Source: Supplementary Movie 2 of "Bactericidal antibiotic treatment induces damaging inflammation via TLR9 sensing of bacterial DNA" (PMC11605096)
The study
The authors compare bactericidal antibiotics (which kill bacteria) with bacteriostatic ones (which halt growth), and ask how bacteria treated with each class affect macrophages and infected mice.

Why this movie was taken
It is one of three live time courses of a clinical Escherichia coli isolate (cEC1): untreated, treated with meropenem, or treated with chloramphenicol. This one is the meropenem condition; meropenem is a beta-lactam that disrupts cell wall synthesis. No macrophages are present. Outer membrane proteins were labelled once, before imaging, with Alexa 647 NHS-ester (red); DNA is stained with Hoechst (cyan). The bacteria are held under a methylcellulose layer containing the antibiotic. Single-panel confocal view, stated to cover 0-6 h. The methods give one image every 5 min for up to 6 h, but the file has 37 frames, which would fit about 10 min per frame; the exact interval is unsure. Scale bar 10 µm.

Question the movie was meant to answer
What happens over time to the shape, membrane label and DNA signal of the bacteria during meropenem treatment?

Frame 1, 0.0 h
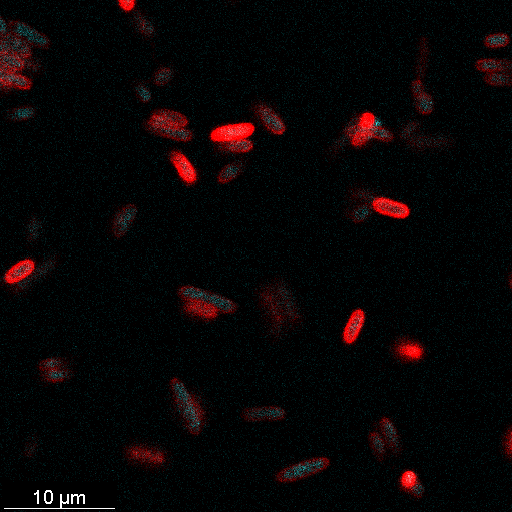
These *E. coli* still have an intact rod-shaped envelope, so any wall damage from meropenem has not yet changed their form. Most in-focus cells are smooth rods about 3-5 µm long, without bulges or breaks. Normally, a peptidoglycan mesh between the inner and outer membranes resists turgor and sets this shape. Growing cells keep cutting the mesh open and inserting new strands, which penicillin-binding proteins crosslink. Meropenem acylates these enzymes, particularly PBP2, which is needed for elongation as a rod, so hydrolases can weaken a wall that is no longer properly repaired. The experiment asks how the cells then fail.

The NHS-ester bound amines on surface proteins once, so it follows old envelope material, while envelope made later should be unlabelled. It outlines several rods as a rim around a Hoechst-stained interior, showing DNA still enclosed and spread along much of the cell.

Labelling differs greatly between cells. A few are far brighter, and some seem filled with label; these were perhaps already permeable, letting dye reach internal proteins, though an optical section grazing the surface could look similar. The compact round bodies may be rods seen end-on, so I would not call them spheroplasts. Some paired rods may be recent sisters or simply neighbours.

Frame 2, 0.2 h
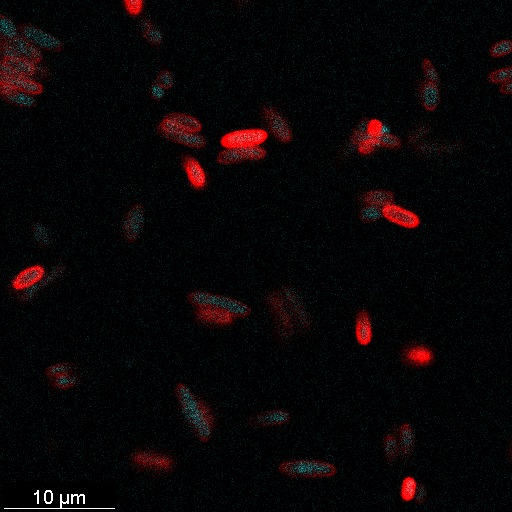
The bacteria still hold their rod shape after about ten minutes, so any loss of crosslinking has not yet weakened the wall enough for turgor to deform it. Where a cell stays level in focus, its outline barely changes: the long rod near the bottom edge remains about 5 µm, with the NHS-ester rim closed around its Hoechst-stained DNA. No bulge or unlabelled stretch of envelope is evident. Meropenem may already be acylating its targets, because damage should build up only as hydrolases keep cutting the existing mesh.

Some loosely held cells shift or tilt beyond the shared drift of the field. A compact, bright body near the lower right now appears as a short rod, supporting the end-on reading over a spheroplast. A dim rod below the brightest cell is no longer seen at its former place; with no debris or released DNA visible, it more likely moved or left focus than lysed.

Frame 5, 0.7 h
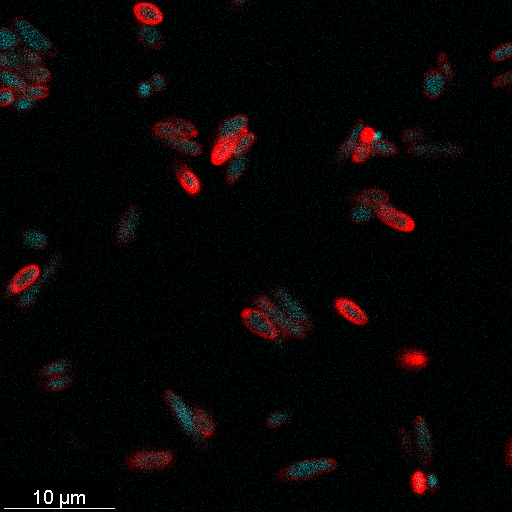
The bacteria still hold turgor and their DNA, but they are already widening. Hoechst-stained bodies across the field have gone from a median of about 0.96 to 1.17 µm wide, and the long rod near the bottom edge broadens at similar length, as does a cell near the upper right. This fits early loss of width control after PBP2 inhibition; in the untreated companion movie the width stays near 0.9 µm, so it is not ordinary growth.

Surface label is now less even: one strongly labelled rod has a bright pole and dimmer sidewalls, and a cell in the central group carries a bright polar spot. In growing *E. coli*, new outer membrane proteins enter mainly at the division site and less along the long axis, so old, immobile ones collect at the poles [PMC11912417]; continued growth could probably produce this. A small bleb or an overlapping neighbour remains possible.

The brightest rod's group rotates early and then settles, with short rods now lying beside it. One neighbour may have divided, but the rearrangement hides its lineage. I see no clear lysis.

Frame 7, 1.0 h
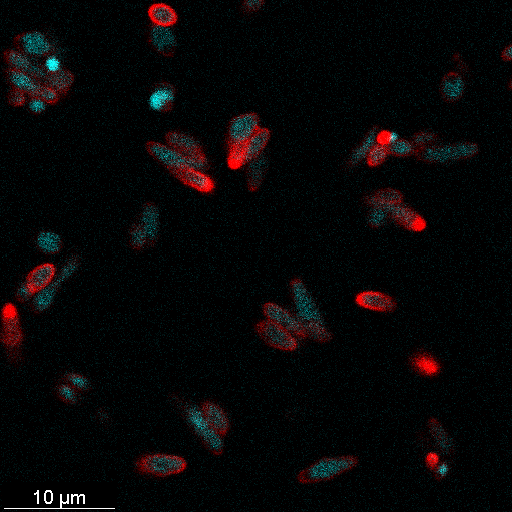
The bacteria are still growing despite meropenem, and growing wider: Hoechst-stained bodies now have a median width of about 1.3 µm, some 35% above the start, while untreated cells do not widen. Hoechst also brightens in most cells, but it does so in the untreated movie too, so it probably reflects growth or dye loading.

Old surface proteins are probably being kept at the poles. The bright-poled rod of the right-hand group has a sharper NHS-ester cap and dimmer sidewalls, and similar asymmetry appears in the brightest rod, in one that has swung against its neighbours, and in one at the left edge. New, unlabelled outer membrane inserted away from the poles would dilute the rest. However, several cells changed sharply only after 0.8 h, too fast for growth alone, so tilt or a focal shift must contribute. The central group's polar spot had gone by 0.8 h and should not count as evidence of growth.

Two bodies, one in the upper-left cluster and one below the top rods, suddenly show intense Hoechst. Their DNA may be compacted or more accessible to dye, but an end-on view could also concentrate the signal. I see no released DNA, and the long rod near the bottom edge broadens at mid-cell with little change in length.

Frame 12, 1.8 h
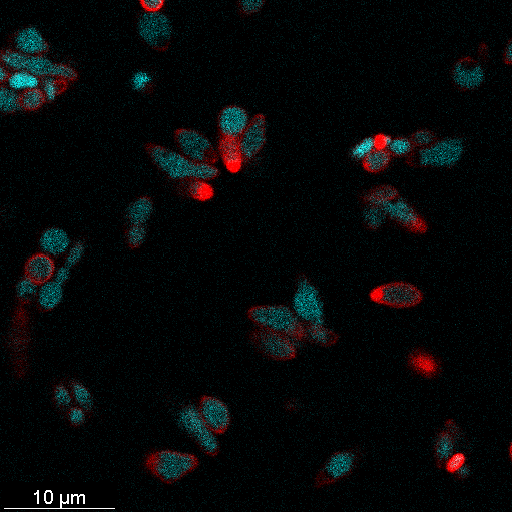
Turgor keeps widening the weakened cells, and many rods have by now passed into lemon or globular shapes; the widening that began in the first hour has brought Hoechst-stained bodies to a median of about 1.4 µm, with the broadest over 2.5 µm. The upright rod of the central group swells steadily to about 2.5 µm across, and the cell near the upper right rounds up, its NHS-ester label left mainly as a cap on one side. This fits PBP2 inhibition: without rod-guided insertion, growth continues but width is no longer held. In the brightest group, a rounded, nearly unlabelled body meets a strongly labelled cylinder, probably new envelope bulging beside old, though two abutting cells could look alike.

One rod in the upper-right group brightens sharply in Hoechst by 1.5 h and stays bright, suggesting its envelope now admits, or its pumps no longer expel, the dye. By contrast, the bright body below the top rods dimmed and recovered within about 20 minutes, so I now favour tilt or focus there. The dim label at the left edge could be a ghost, but focus loss is as likely; no DNA release is visible.

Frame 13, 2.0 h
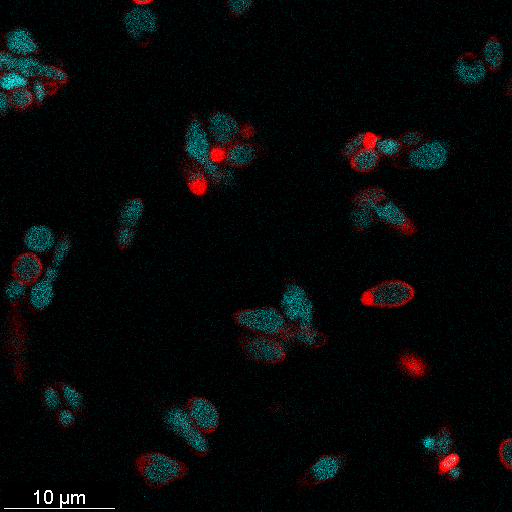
Turgor probably continues to round cells whose wall synthesis is blocked. In the upper-right group, the broad cell shortens and becomes oval, leaving faintly labelled envelope beyond its Hoechst-stained body. The bright-poled rod keeps its narrow NHS-ester cap while the body behind it looks slightly fuller, as expected if old polar wall resists deformation better than sidewall. In the rounded cell near the upper right, a DNA-poor pocket remains under the labelled cap, perhaps widened periplasm or nucleoid-free cytoplasm.

The brightest group rearranges abruptly, and its labelled cylinder is replaced by a compact bright spot. The cylinder has probably tipped end-on; collapse is possible, but neighbouring cells moved too. The Hoechst-bright rod in the upper-right group is now a dim, rimmed oval, so my earlier reading of lasting dye entry is weakened: it may have lost DNA or left focus, exposing another cell. I see no released DNA, so lysis remains unproven.

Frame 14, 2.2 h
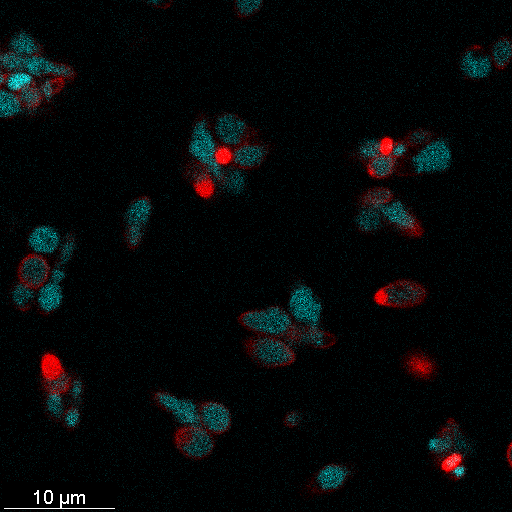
The cells remain swollen with DNA enclosed, and the few abrupt changes come mostly from movement rather than a new step of wall failure. The central group and the bright-poled rod on the right barely change in form, so swelling is slow on this timescale, probably limited by continued growth and gradual cutting of the wall.

The cell near the bottom edge that looked lemon-shaped has moved against its neighbours and now looks round, about 3.5 µm across, with NHS-ester label concentrated on one side beside a DNA-poor region. It probably tilted, since rounding alone would not carry it there. The neighbouring rod now shows a narrow end and a wider body, fitting local bulging beside firmer old wall, though it has turned too.

A strongly labelled cap joined to a dim, Hoechst-stained body appears beside the lower-left trio as the dim label above it vanishes. If these are one cell, my possible ghost was simply an out-of-focus cell. No DNA release is visible.

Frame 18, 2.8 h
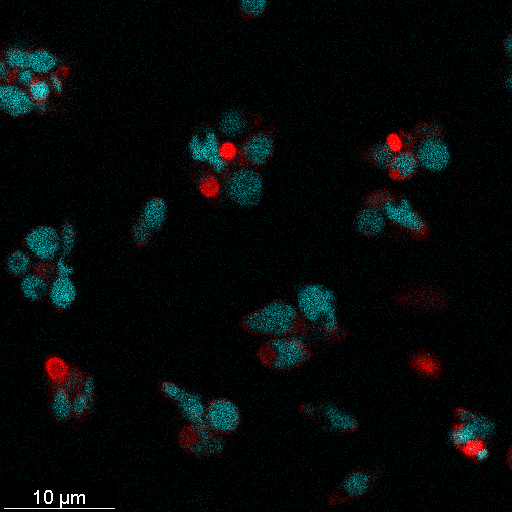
Turgor is now rounding several cells into spheroplast-like bodies, as expected when growth continues without PBP2-guided wall insertion. In the brightest group, one dim cell enlarges stepwise into a sphere about 3 µm across, though some of its gain may come from entering focus. The broad cell in the upper-right group also becomes nearly circular, and the upright central cell swells while keeping a narrow extension, probably a remnant of firmer wall. These spheres carry little NHS-ester label, fitting expansion through new, unlabelled envelope.

DNA is also becoming unevenly placed. A notch deepens in the Hoechst signal of a cell in the brightest group, and the lower central cell develops a labelled, DNA-poor pocket at one pole. Such pockets could be enlarged periplasm or nucleoid-free cytoplasm; an overlapping neighbour could mimic the notch.

The bright-poled rod loses its rim and Hoechst first, then its cap fades to a haze. Lysis is possible, but loss of focus better explains the fading of both signals.

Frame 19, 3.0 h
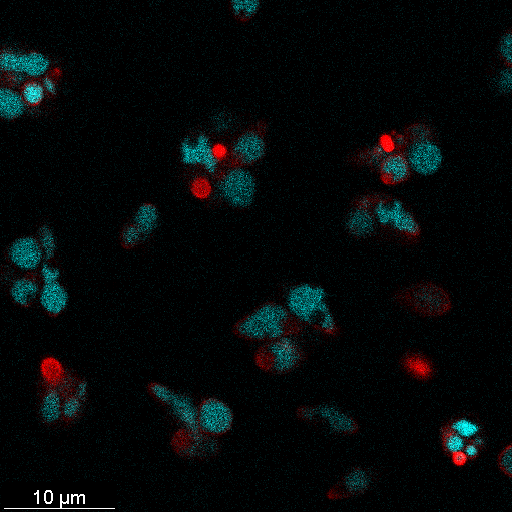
Meropenem-treated cells keep their swollen form over these ten minutes or so, while their contents become more unevenly arranged. The notched cell in the brightest group keeps its deep, lobed Hoechst outline, making a passing overlap less likely, and similar indentations sharpen in the elongated cell below the upper-right group and one in the left cluster. The upright central cell shows a DNA-poor gap beside its narrow extension. Probably, inner membrane is drawing away locally and enlarging periplasm, or vacuole-like spaces are displacing cytoplasm; without an inner-membrane marker I cannot separate these from nucleoid rearrangement.

The lower-right group abruptly resolves into compact, Hoechst-bright bodies. Group rotation into end-on views is likeliest, although DNA condensation or greater dye entry could contribute. A hazy cell right of the central group regains a labelled rim and faint Hoechst, showing that fading here can be reversible focus loss. I see no clear lysis.

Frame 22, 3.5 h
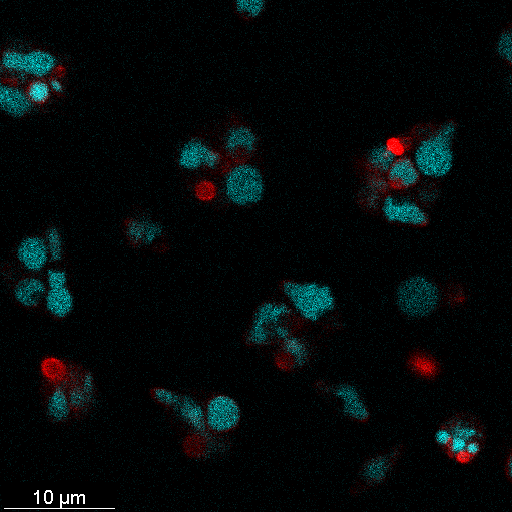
DNA-poor spaces are probably enlarging inside some swollen cells, as expected if water-filled periplasm or vacuole-like compartments push cytoplasm aside once the wall no longer restrains the membranes. The left cell of the central group shows this best: a notch appears in its Hoechst signal and deepens stepwise until the DNA forms a crescent around a dark area. Its upper neighbour instead loses the narrow extension beyond its gap and ends as a compact, angular body; rupture or retraction is possible, but a new labelled point opposite suggests it turned.

The indentations in the brightest group and the elongated upper-right cell largely fill in, so I relied too much on persistence earlier; these spaces may be transient or lie outside the section.

The rimmed cell right of the central group abruptly becomes a dim Hoechst sphere nearly 4 µm wide, with label only to one side. It may have rotated, or its spheroplast may have pushed out of old envelope. No DNA release is visible.

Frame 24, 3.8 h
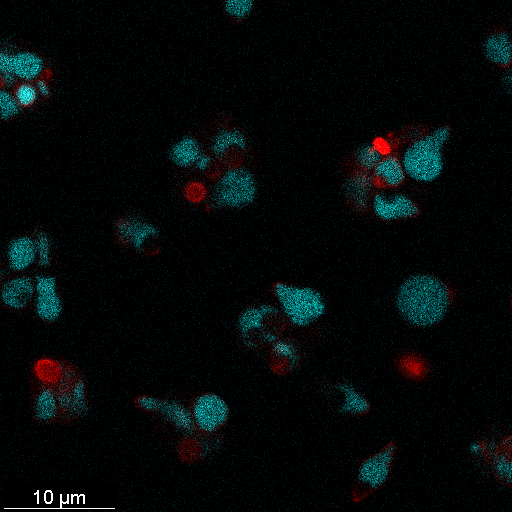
Turgor is probably still inflating the spheroplast right of the central group. Its Hoechst-filled body grows from about 3.7 to 4.4 µm. The signal per area also rises by about half, so coming into focus explains part of the gain. NHS-ester label now hugs one edge, as expected if old envelope stays as a patch while the rest expands unlabelled. A spindle-shaped cell near the bottom shows the same pattern as it sharpens, with label kept at both poles around a wide middle.

In the left central cell, the spaces widen until DNA is left as a lobe and thin strands. In the group that grew around the first brightest rod, the upper right cell has DNA arched over a rounded, faintly labelled region. Label there favours enlarged periplasm bounded by outer membrane over simple nucleoid rearrangement, though an underlying cell could look similar.

The compact Hoechst-bright bodies at lower right dwindle, then vanish from their place just as a labelled cluster appears at the neighbouring edge, so the group was probably displaced rather than lysed.

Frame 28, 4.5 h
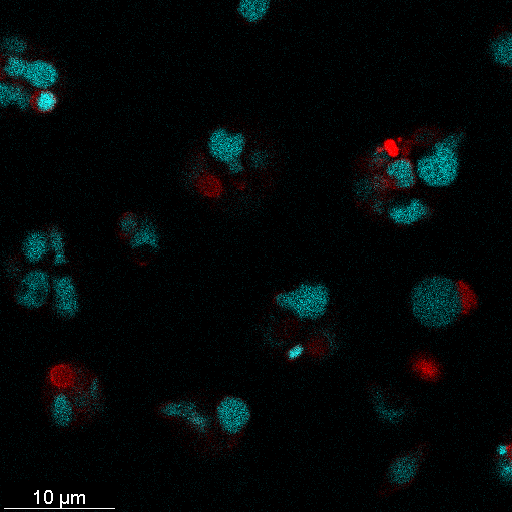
The swollen cells are now failing in different ways, and several lose DNA from their place. In the group around the first brightest rod, the lower-right sphere hollows, shrinks and loses nearly all Hoechst by 4.3 h, halving that group's strongly stained area, while the labelled cell beside it holds its position. Leakage after membrane rupture is plausible, but an upper neighbour fades too and the labelled cell's section widens, so some tilting remains possible.

In the central group, labelled spaces leave the DNA as thin, fading arcs, further favouring enlarged periplasm over nucleoid rearrangement. Faint Hoechst and label now fill much of the rounded zone around these cells; released contents held near the group could do this, as could cells lying out of focus. A compact, intensely Hoechst-stained body with a labelled rim appears there at 4.0 h and persists. It is probably condensed DNA or a small cell newly open to dye.

The large spheroplast has almost stopped widening at about 4.5 µm, while a labelled, DNA-free cap beside it enlarges from 4.2 h. Old outer membrane may be separating from the cytoplasm there, although rotation could bring a cap into the section.

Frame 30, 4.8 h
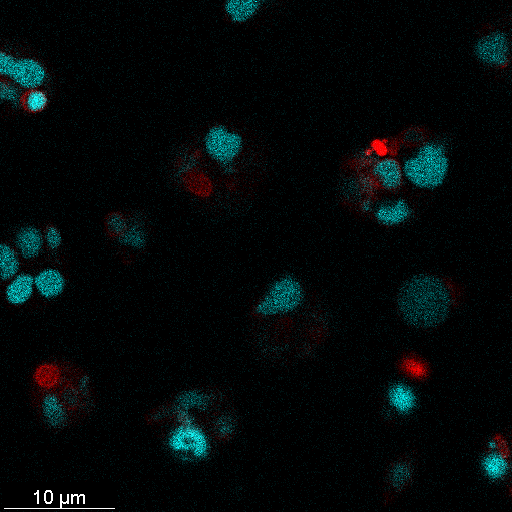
More cells lose their DNA signal while others may be taking up dye as their envelopes lose barrier function. In the central group, the hollowed cells' DNA arcs fade almost away, leaving a rounded zone about 8 µm across with faint label and diffuse Hoechst beside the intact upper cell. Loss of DNA from ruptured cells would fit, though rolling could also carry them out of focus. The compact bright body there is gone by 4.7 h, leaving its lysis or displacement open.

In the lower central group, an intensely Hoechst-stained body about 3.5 µm wide appears by 4.7 h, riddled with dark holes that merge into a C-shaped gap by 4.8 h. Those holes fit vacuole-like spaces displacing cytoplasm, and the brightness fits a leaky envelope or failed efflux. However, the round, rimmed neighbour disappears at the same step, so the group may have rolled and exposed another cell. A compact Hoechst-bright body below the strongly labelled spot replaces a faint crescent, with the same ambiguity.

The large spheroplast holds near 4.6 µm but its Hoechst dims, and its NHS-ester cap fades quickly, weakening my suggestion of outer membrane separation and favouring tilt or focus. At the left edge, a hollowed cell yields to smooth ovals in one step, which is rearrangement rather than repair.

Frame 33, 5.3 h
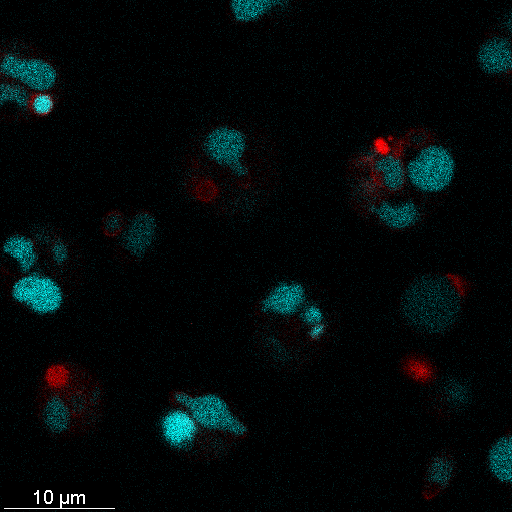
Turgor is still inflating cells with weakened walls. The large spheroplast widens again, from about 4.6 to 5.2 µm. Its Hoechst signal has fallen by about 60% since 4.2 h, more than the roughly 40% expected from dilution in the larger volume, so it is probably also leaking DNA or dye, unless a changing focal plane adds to the loss. Its NHS-ester cap returns at the edge, supporting old envelope kept as a patch. The broad cell in the upper-right group smooths into a sphere about 4 µm wide. In the lower central group, a cell comes into view swollen at its middle with narrow ends, as if firmer poles resist bulging.

The neighbouring Hoechst-bright cell loses its C-shaped gap gradually and ends as a smooth sphere. Rotation, or a vacuole-like space closing, could explain this.

The compact bright body near the labelled spot drifts aside, then becomes dim in one step. DNA loss after rupture is possible, but so is leaving focus. Small bright bodies also reappear in the central group, making displacement likelier than lysis for the one that vanished there.

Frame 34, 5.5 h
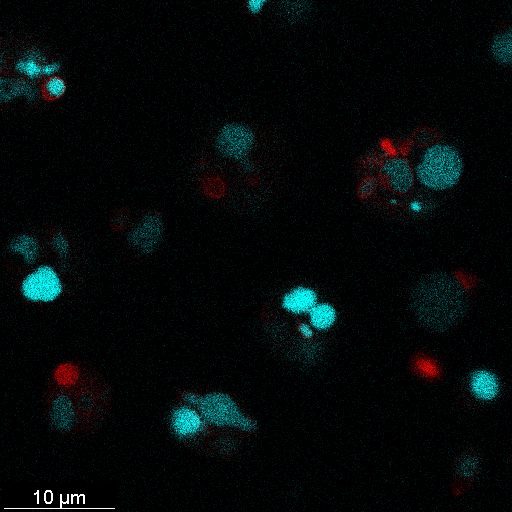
Cells now fail within single steps, some losing DNA and others becoming compact and bright. In the upper-right group, the broad lower cell is replaced by a spot about 1 µm wide in a haze that nearly doubles in Hoechst. The adjoining sphere, rimmed cell and labelled remnant hold their places, so rupture with a condensed DNA remnant is likelier than a roll, although a small rimmed cell also comes into view nearby.

In the central group, the upper cell becomes compact and much brighter in Hoechst, beside an equally bright sphere about 2.3 µm wide, and the left group's lower cell also tightens and brightens. Dye entry with collapse of the cytoplasm around its DNA would fit. A focal shift could add to this, but the large spheroplast and the spindle-shaped cell keep nearly the same size, so it is unlikely to be uniform. Some rod-shaped cells in the untreated movie also stain intensely, so brightness alone does not prove a broken envelope.

A bright body about 2.5 µm wide lies near the formerly dim one, making the DNA loss I suggested there less likely than focus loss. The large spheroplast stays dim and keeps its width, without visible bursting.

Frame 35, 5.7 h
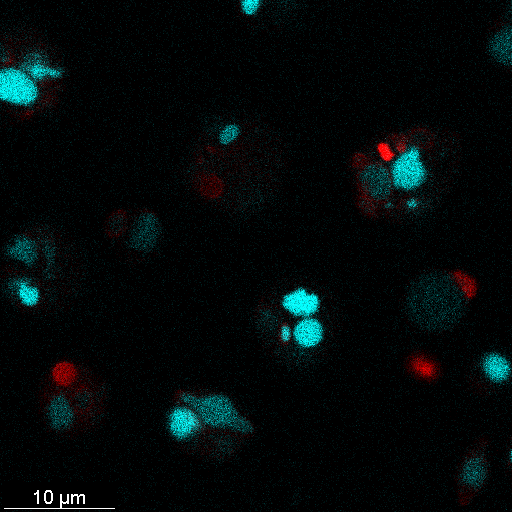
Swollen cells are collapsing one by one, some with their DNA signal lost and others stained more strongly. In the group around the first brightest rod, the last large Hoechst-filled body, about 3.5 µm wide, is reduced in one step to a bright piece about 2 µm across, leaving mainly faint label and diffuse Hoechst; the labelled cell beside it stays put, so rupture is plausible, though the body could have left the section.

In the upper-right group, the sphere about 4 µm wide gives way to a narrower, pointed body with much stronger Hoechst, and haze remains around it. A dim cell in the upper-left cluster similarly gives way to an intensely stained oval. Both fit loss of turgor with cytoplasm collapsing around DNA as dye enters. The central group's two bright cells stay bright although the group has rolled, so lasting dye entry now seems likelier than a focal shift there.

The left group's lower cell loses over half of its in-section Hoechst, shrinking from about 3.4 to 1.8 µm as the haze beside it grows. This could be condensed DNA left after rupture, but most of the cell may instead have left the section.

The large spheroplast remains dim and about 5.3 µm wide with its NHS-ester cap, so failure is not synchronous.

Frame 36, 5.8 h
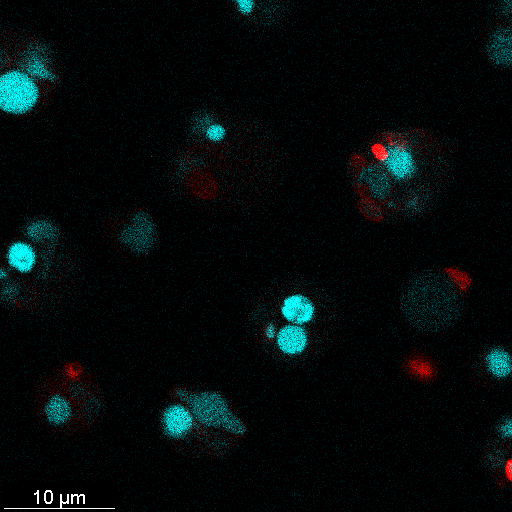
The brightly stained cells are mostly settling into smooth, rounded bodies, as membrane-bound contents would when little wall remains to hold an angular shape. In the central group, the lobed upper cell becomes a near-circle about 2.8 µm wide with a narrow DNA-poor cleft, while its neighbour stays near 2.6 µm. The intensely stained oval in the upper-left cluster also rounds, to nearly 4 µm. Their Hoechst stays strong, fitting lasting dye entry with DNA still retained, though rotation could alter both outlines.

In the left group, the small bright body is lost from its place as an upper cell turns bright, so the group probably rolled. Yet faint Hoechst keeps rising between its cells, so DNA leaking from the cell that shrank remains possible. A similar diffuse zone surrounds the central and upper-right groups, while a bright cell lying alone near the right edge has far less, so simple glare does not explain it; cells above or below the section might.

The upper-right group's pointed body shrinks, dims and blurs, which could be focus loss or leakage.

The large spheroplast remains unburst, about 5.4 µm wide, dim and still capped by old NHS-ester-labelled envelope, so failure remains uneven.

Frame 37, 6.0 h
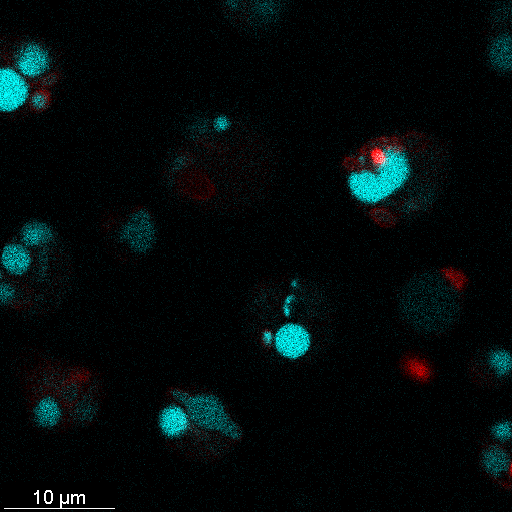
One swollen cell in the central group has probably ruptured and spilled its DNA, the most graphic candidate for lysis so far. Its near-spherical, Hoechst-bright body is replaced within one step by a thin, beaded strand spanning about 3.5 µm, lying in a diffuse Hoechst haze. The small labelled neighbour barely moves, arguing against a simple roll, although the cell could have left the section. The lower cell widens from about 2.6 to 3.1 µm, through swelling or better focus, and keeps its DNA.

In the upper-right group, an intensely stained, kidney-shaped body bends around the NHS-ester-bright remnant, where a dim cell and a brighter one had lain. This could be one curved cell brought into section, or two cells touching after the dim one admitted dye; its return favours focus loss for the earlier fading of the pointed body. Faint Hoechst and label still fill the area where the sphere of this group had been. In the group around the first brightest rod, almost no strongly stained body is left, only a labelled cell inside a faint zone some 9-10 µm across.

The large spheroplast is still capped and unburst, at about 5.5 µm, but is now very dim. After six hours, loss of rod shape is widespread, but rupture remains uneven.

